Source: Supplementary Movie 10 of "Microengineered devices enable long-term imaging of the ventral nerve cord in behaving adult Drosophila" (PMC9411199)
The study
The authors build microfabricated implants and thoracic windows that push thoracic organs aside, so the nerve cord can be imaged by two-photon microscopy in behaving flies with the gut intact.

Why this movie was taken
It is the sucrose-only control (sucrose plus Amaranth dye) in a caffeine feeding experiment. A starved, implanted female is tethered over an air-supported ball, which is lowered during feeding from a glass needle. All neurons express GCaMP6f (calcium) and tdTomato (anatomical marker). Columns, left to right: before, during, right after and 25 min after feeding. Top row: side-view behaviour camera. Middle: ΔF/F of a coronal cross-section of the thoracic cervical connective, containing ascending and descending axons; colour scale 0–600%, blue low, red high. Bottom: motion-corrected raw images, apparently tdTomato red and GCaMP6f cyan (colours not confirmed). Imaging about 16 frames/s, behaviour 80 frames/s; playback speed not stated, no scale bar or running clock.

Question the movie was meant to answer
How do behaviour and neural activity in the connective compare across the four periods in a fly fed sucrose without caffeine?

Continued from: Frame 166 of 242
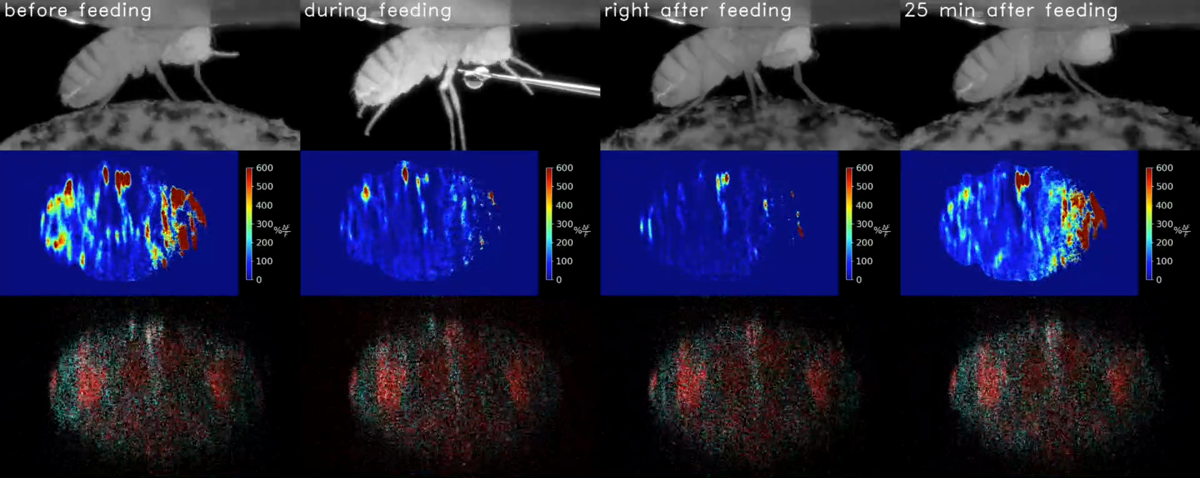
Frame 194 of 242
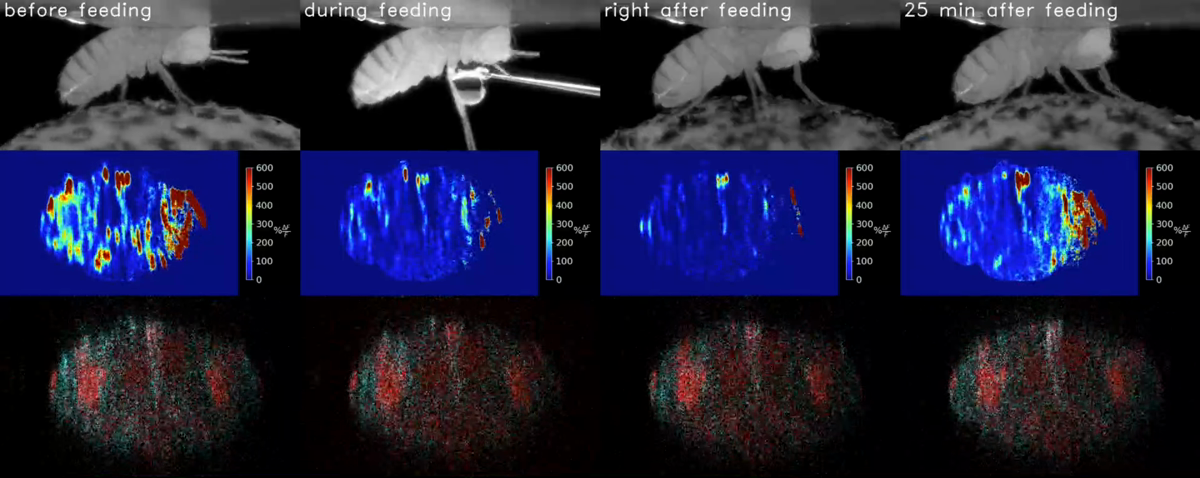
Before feeding, the fly walks, then slows the ball to a near stop and raises both forelegs in front of its head. The dorsolateral bundles broaden during walking and then begin to recede with the flanks, while ventral axons, quiet in the earlier rise, brighten and hold through the foreleg raising. These ventral axons may therefore carry a foreleg or head-grooming signal; in other work, some ascending neurons report foreleg actions and eye grooming (PMC10076225), and some descending neurons are active in head grooming (PMC9605690).

During feeding, the smaller paramedian and dorsolateral bundles first fade while the legs hang still, then brighten together when the hindlegs swing. This supports their link to leg movement without ground contact. The droplet also swells at that moment, with the proboscis still withdrawn, so contact with the legs could have triggered the movement.

Right after feeding, the standing fly extends and withdraws its proboscis repeatedly with little connective change, reinforcing that proboscis action needs no large neck signal. At 25 minutes, the fly stands on a nearly still ball and repeatedly raises its forelegs to and over its head; the ventral group brightens again while dorsolateral axons change only modestly, and the larger paramedian bundle stays saturated. When the forelegs come down, the ventral group fades.

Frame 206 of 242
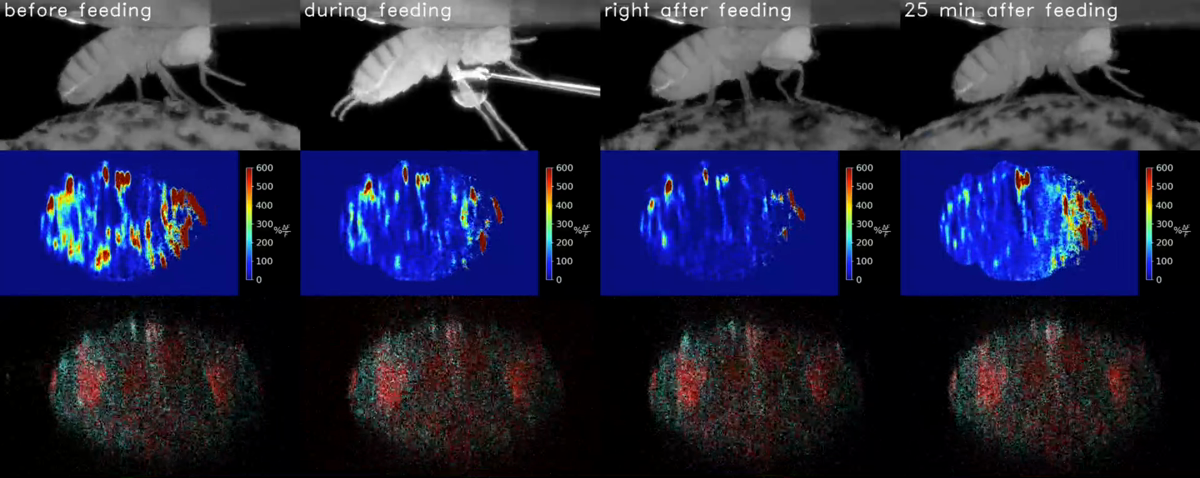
Right after feeding, the standing fly extends its proboscis once more, then starts moving its legs, and the two neighbouring paramedian populations diverge. The smaller bundle and a dorsolateral bundle climb to saturation as a foreleg lifts and folds beneath the head, while the larger one dims. This repeats the earlier opposition at movement onset, strengthening the idea that the larger bundle favours standing in this period. The ΔF/F changes appear to begin before the legs move, but the raw rise comes with the first foreleg movement, and the larger bundle's early dip is within its usual fluctuation, so no preparatory signal is established.

During feeding, the suspended hindlegs repeatedly sweep behind the abdomen while the middle legs swing around a large droplet the mouth does not touch. Dorsolateral and flank axons build gradually, and a faint ventral group joins them, fitting bout-level drive or accumulating GCaMP6f signal.

Before feeding, the fly raises its forelegs above its head on a nearly still ball, then brings them down. Flank activity recedes while paramedian and ventral axons stay high, again linking the ventral group to foreleg raising more than to walking. At 25 minutes, a foreleg reaches forward again while the body mostly stands, without renewed dorsolateral recruitment; the larger paramedian bundle remains saturated.

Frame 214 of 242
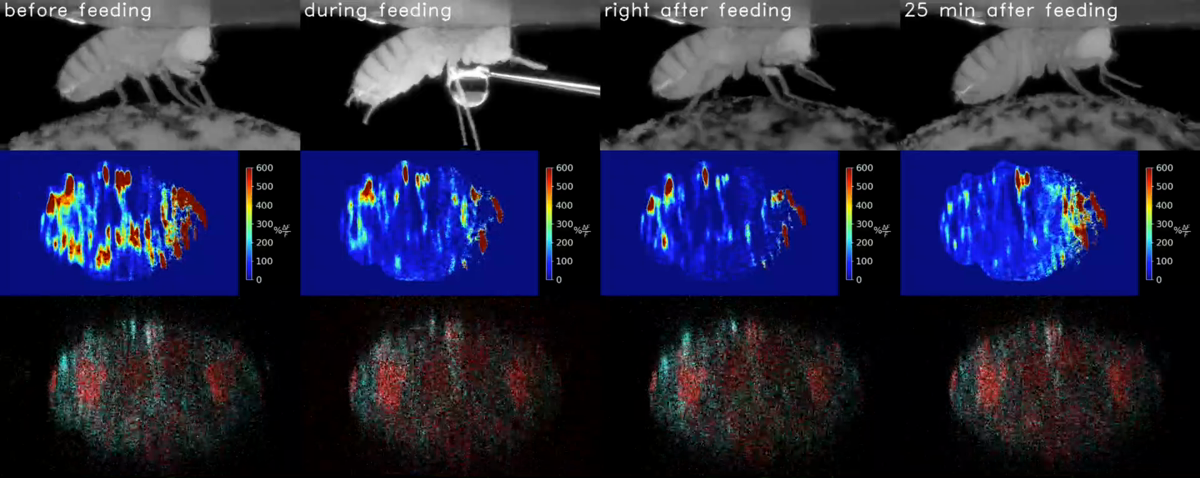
Right after feeding, the fly moves from the folded-foreleg posture into stepping, and recruitment spreads from the dorsal axons to deeper ones. Both forelegs reach out at head level, then come down and alternate over the turning ball. The dorsolateral bundle grows, with raw GCaMP6f rising too, then a deeper lateral spot and faint deep midline axons strengthen. The smaller paramedian bundle stays saturated while its larger neighbour remains low. Since that neighbour stayed near saturation in the first walking bout, calling it standing-associated was too simple; it may depend on which leg action or state precedes movement.

Before feeding, renewed stepping gathers the legs and folds the forelegs beneath the head. The dorsolateral bundles broaden again and ventral axons strengthen, reversing the brief decline and fitting renewed drive or leg feedback.

During feeding, the suspended legs keep swinging while dorsolateral calcium rises modestly. At 25 minutes, the forelegs return to the ball and flank activity recedes slightly.

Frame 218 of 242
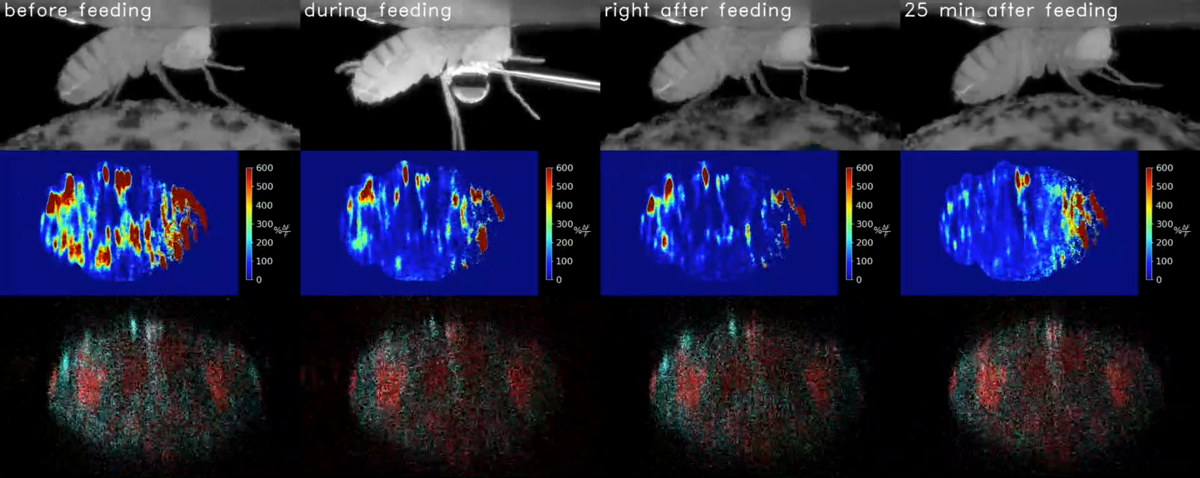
Before feeding, the walking fly moves through many leg positions over a turning ball. The forelegs unfold from beneath the head, one reaches out, both come down and one rises again, while the dorsolateral, paramedian and ventral axons stay near their previous levels. The ventral axons are therefore unlikely to mark the folded-foreleg posture. Their steadiness cannot separate a sustained command from rhythmic leg feedback, because this stretch is shorter than the averaging of the ΔF/F map, and GCaMP6f decay and saturation smooth it further.

Right after feeding, the forelegs fold and reach again with the dorsal pattern nearly fixed: the smaller paramedian bundle stays saturated and its larger neighbour low. The opposition thus persists beyond movement onset, across different foreleg actions.

During feeding, the suspended hindlegs drop and swing up behind the abdomen, while dorsolateral calcium holds and a faint ventrolateral group strengthens slightly. At 25 minutes, the forelegs lift forward without clear new axon recruitment.

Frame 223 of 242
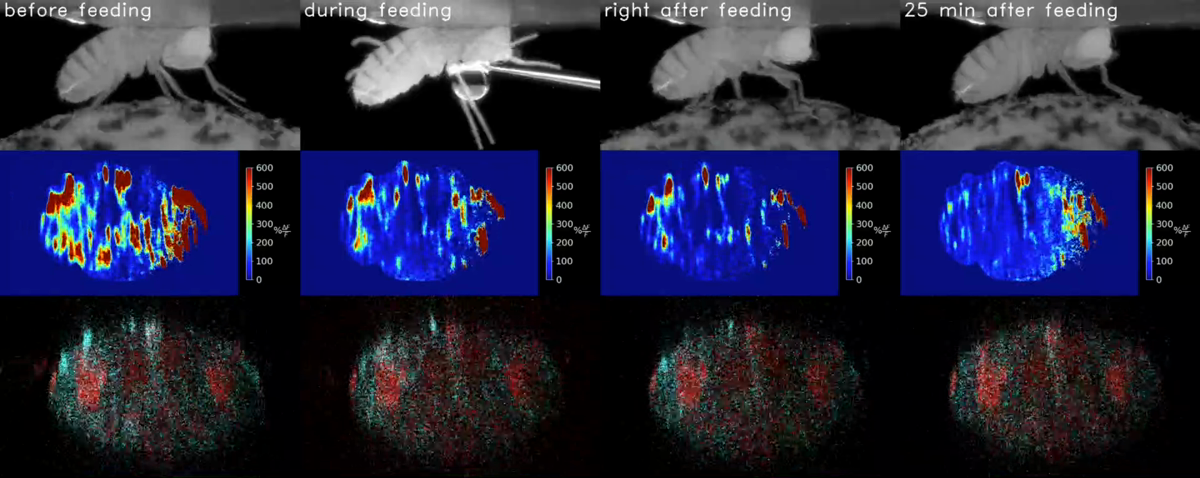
During feeding, the suspended fly keeps moving its legs beside the droplet without feeding. The hanging legs separate, swing forward beneath the droplet and come together again, as a hindleg drops and rises behind the abdomen. The dorsolateral bundle nears saturation and the ventrolateral group below it climbs, so drive or pooled leg feedback is still building without ground contact; the averaged ΔF/F map and slow GCaMP6f would hide any rhythm at the pace of these swings.

Before and right after feeding, the forelegs likewise change phase over the ball with little change in the connective. The much broader activity before the meal shows that similar leg actions can accompany very different recruitment, so arousal, gait vigour or bout history probably matters.

At 25 minutes, the forelegs come down from their reach as flank activity recedes and the larger paramedian bundle slips slightly from its peak, probably reflecting waning drive.

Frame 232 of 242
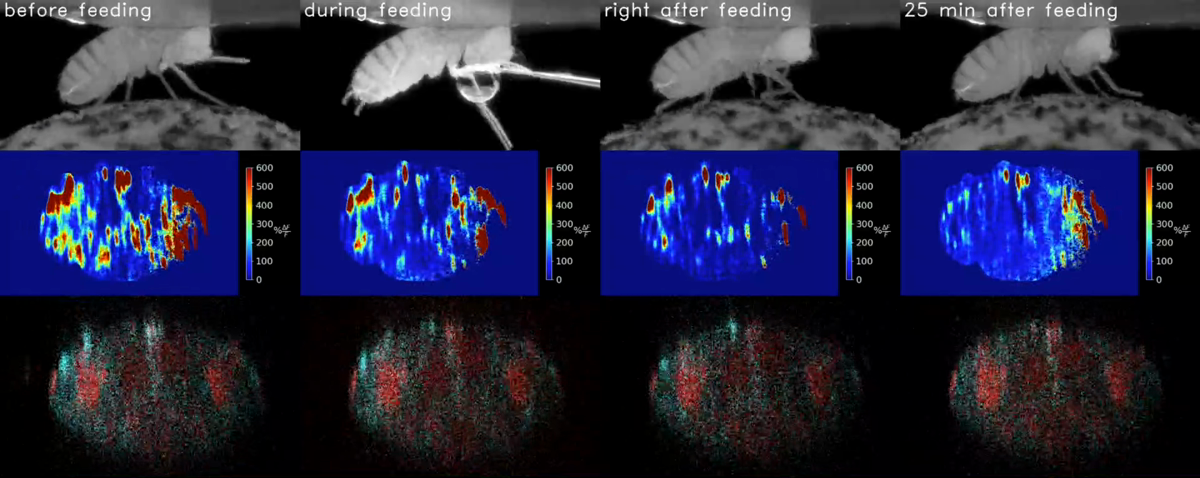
Right after feeding, the larger paramedian bundle climbs back toward saturation while its smaller neighbour stays high and the legs keep stepping. My recent claim that their opposition persists through movement is therefore too strong. The first walking bout also had both bundles high, so the larger one's dip may mark the transition into movement, after which it rejoins. The dorsolateral bundles shrink slightly over the same steps, so the two populations are not under one common drive.

At 25 minutes, the smaller paramedian bundle is recruited again and the flank spreads inward as the forelegs resume reaching, repeating the pairing seen at earlier movement onsets.

During feeding, the suspended legs swing down, fold up and drop several times, while dorsolateral and opposite-flank calcium keeps building. This fits sustained drive or pooled feedback, though tissue motion could inflate the flank. Before feeding, a foreleg reaches to head level while the dorsolateral and larger paramedian bundles hold, but the ventral and deep midline axons begin to fade, so the broad pattern is no longer one block.

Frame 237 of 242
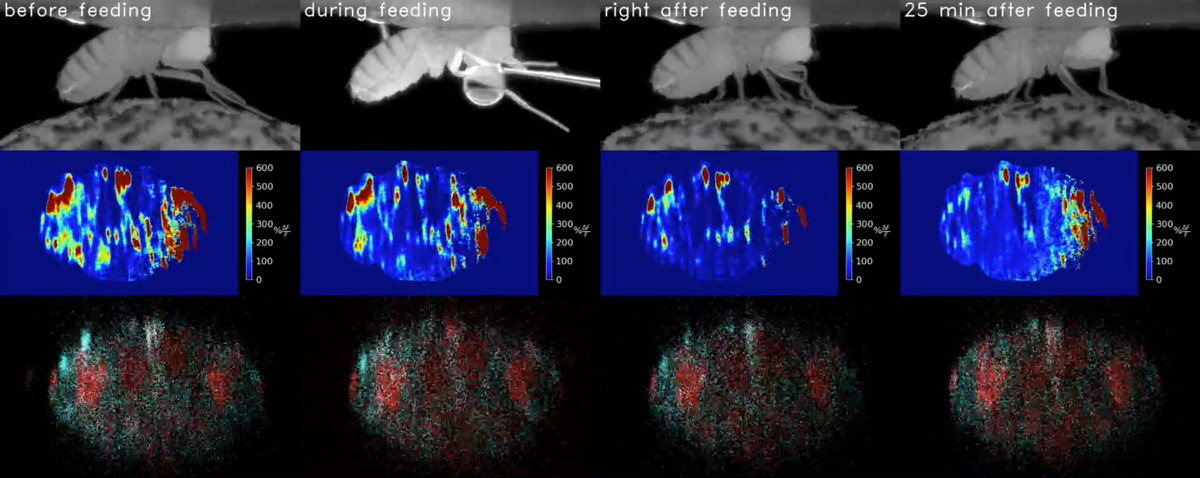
During feeding, the suspended hindlegs drop from behind the abdomen, swing forward, stretch back and fold up, while the smaller paramedian and dorsolateral axons barely change. The slow upward climb I described earlier is reaching a plateau, although saturation could hide further increases. Across all four periods the legs change position far faster than ΔF/F does, but averaging and slow GCaMP6f would produce this even in rhythmic axons, so sustained drive and pooled feedback both remain possible.

Right after feeding, the fly keeps stepping and both paramedian bundles stay high, but the dorsolateral and flank patches shrink a little further. That again suggests separate control, with lateral drive waning first. At 25 minutes, both paramedian bundles stay high as the forelegs leave their reach. Before feeding, dorsolateral activity holds while the forelegs come down onto the ball, but ventral, deep and flank axons continue to fade even though the fly is still walking.

With the broadest recruitment still in the unfed period, activity follows movement bouts and arousal better than the sucrose meal or elapsed time.

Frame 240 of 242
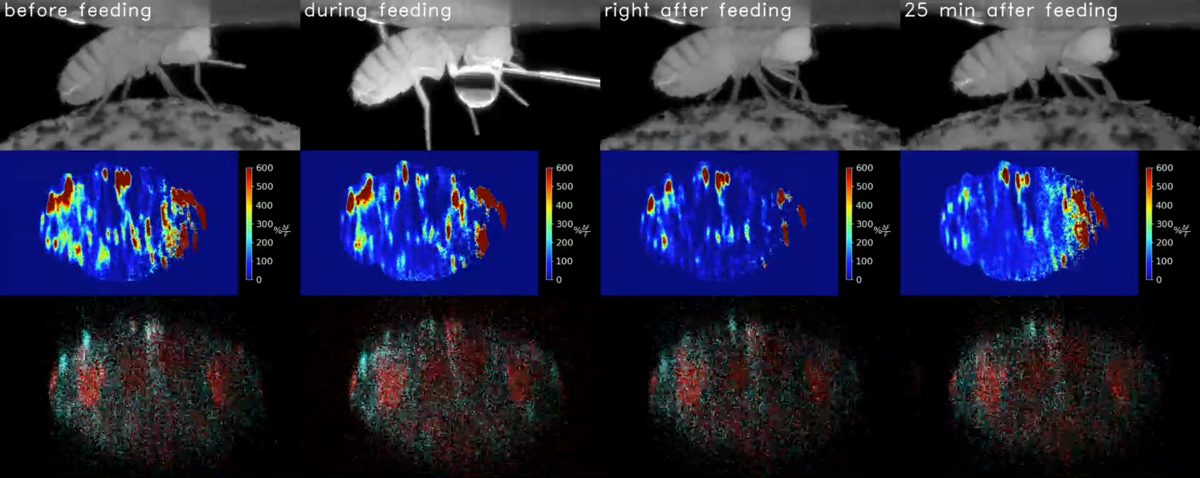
During feeding, the suspended fly keeps changing leg position with little new axon recruitment. Legs held forward around the droplet swing down and separate, and a hindleg comes to hang below the thorax, while the smaller paramedian, dorsolateral and flank axons stay high, still fitting a drive or feedback that outlasts single movements.

Before feeding, the walking fly lifts a foreleg to head level as flank, ventrolateral and ventral activity recedes, so that reach needs no added recruitment. Right after feeding, both paramedian bundles persist through further steps. At 25 minutes, the lateral flank fills in modestly with the forelegs down on the ball, but tissue motion could contribute.

My last conclusion needs a limit: these short excerpts from one fly link large activity changes to movement, but bouts this strong could mask a smaller effect of the meal or elapsed time.

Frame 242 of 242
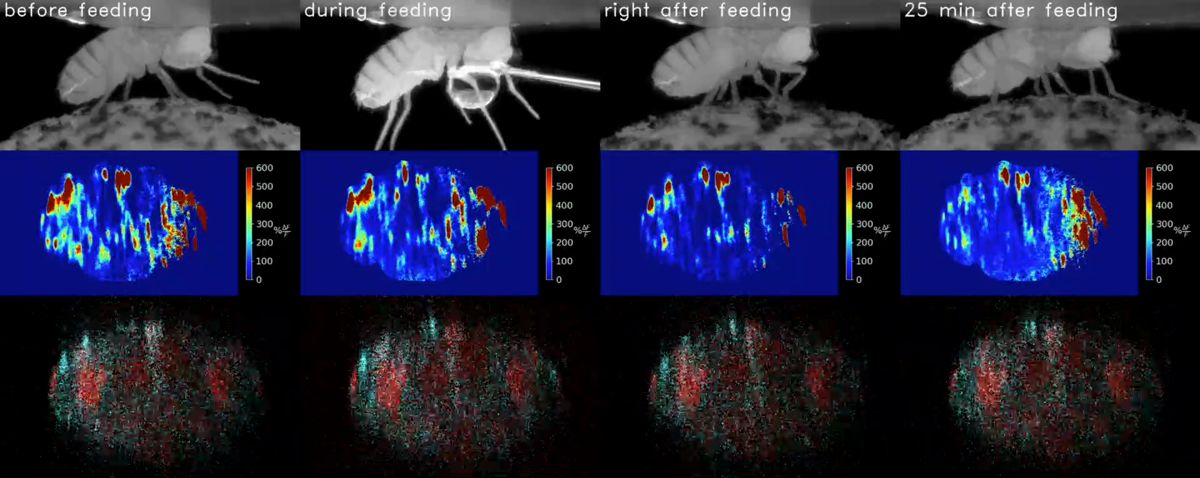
The four recordings end in different states. During feeding, a leg sweeps across the droplet, then the legs spread and hang, yet the smaller paramedian, dorsolateral and flank axons hold their levels. Before feeding, a second foreleg rises and both then stretch ahead of the head, while flank, ventrolateral and ventral axons continue to fade. Right after feeding, the forelegs flex beneath the head and both paramedian bundles stay high. At 25 minutes, the fly begins to move on a turning ball, and the flank, ventrolateral and paramedian axons rise with it, another small movement-linked recruitment.

The sucrose control therefore ends without a stepwise rise or fall from before the meal to 25 minutes after it. Movement bouts and their underlying drive probably shape most of this traffic, with descending commands and ascending feedback inseparable in this cross-section. A caffeine effect would need to stand out from these large bouts, ideally in periods of matched behaviour.

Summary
The cervical connective carries descending commands from the brain and ascending reports of leg and body state; GCaMP6f brightens in axons that are firing. In this fly, sparse axon groups were active during stillness and broader populations joined during movement bouts. During feeding, the fly drank: the droplet shrank to about two-thirds of its width under the mouthparts (about frames 31–64) while the legs hung still and the connective stayed near its resting level. Suspended leg swings began at frame 98, sustained movement from 117 recruited dorsolateral and flank axons, and the proboscis was withdrawn by about 130, so this recruitment followed leg movement, not ingestion. Right after feeding, dorsolateral and paramedian axons rose with a walking bout (about frames 16–78), faded during standing and repeated proboscis extension (about 130–202), then returned with new leg movement (203 onward). At 25 minutes, widespread calcium at frame 1 declined by frame 65 as the fly stood, then returned more strongly with foreleg actions and stepping (78–153). Before feeding, the fly stood still until frame 158, when walking began and recruitment spread ventrally by frame 180. Frame numbers are given because playback speed is unknown. The ΔF/F map is averaged over several frames on each side, and leg cycles are too fast for these frames, so small leads of calcium over movement and a lack of step-by-step modulation are not evidence about the axons.

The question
The movie answers this partly. All four periods contain both quieter episodes and leg-movement bouts, and connective activity varies at least as much within a period as between periods. At frame 1, activity is broadest 25 minutes after feeding; by frame 218 it is broadest before feeding, and at frame 155 right-after-feeding activity is lowest while the fly stands. No stepwise change follows the meal. No wave sweeps the whole connective during stillness, unlike in the study's movie of flies fed high-concentration caffeine. One fly, short excerpts, unmatched behaviour, saturated ΔF/F and a motion-prone flank cannot exclude a modest sucrose effect.

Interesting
Neighbouring paramedian populations separate at movement onset. Right after feeding, the larger bundle, which straddles the midline, falls while the smaller rises (frames 100–113, and more weakly 203–214), but both are high by frame 232. They may mark a transition in motor state. Confidence is moderate for the pattern, low for its meaning. Sparse driver lines, onset-aligned imaging and optogenetic silencing would test this.

Dorsolateral axons saturate while the suspended legs move (frames 124–155), so ground contact is not required, and they stay active after the mouth leaves the droplet. They could carry motor drive or proprioceptive feedback. Confidence is high for recruitment, low for direction. Imaging identified ascending and descending lines separately, with leg proprioceptors silenced, could distinguish these.

A ventral axon group follows forelegs raised toward the head more than walking: it stays high before feeding when the ball nearly stops and the forelegs rise (about frames 186–202), and brightens at 25 minutes in similar postures (about 12–34 and 163–186). It could carry a head-grooming command or foreleg feedback; ascending neurons reporting foreleg actions and eye grooming (PMC10076225) and descending neurons active in head grooming (PMC9605690) are known. Confidence is moderate for the association in this one fly. Scoring grooming from several cameras while imaging identified lines would test it. By contrast, the apparent calcium build-up before walking at 158 is mostly averaging; only the smaller paramedian bundle rises earlier in the raw signal, once, by about eight frames.

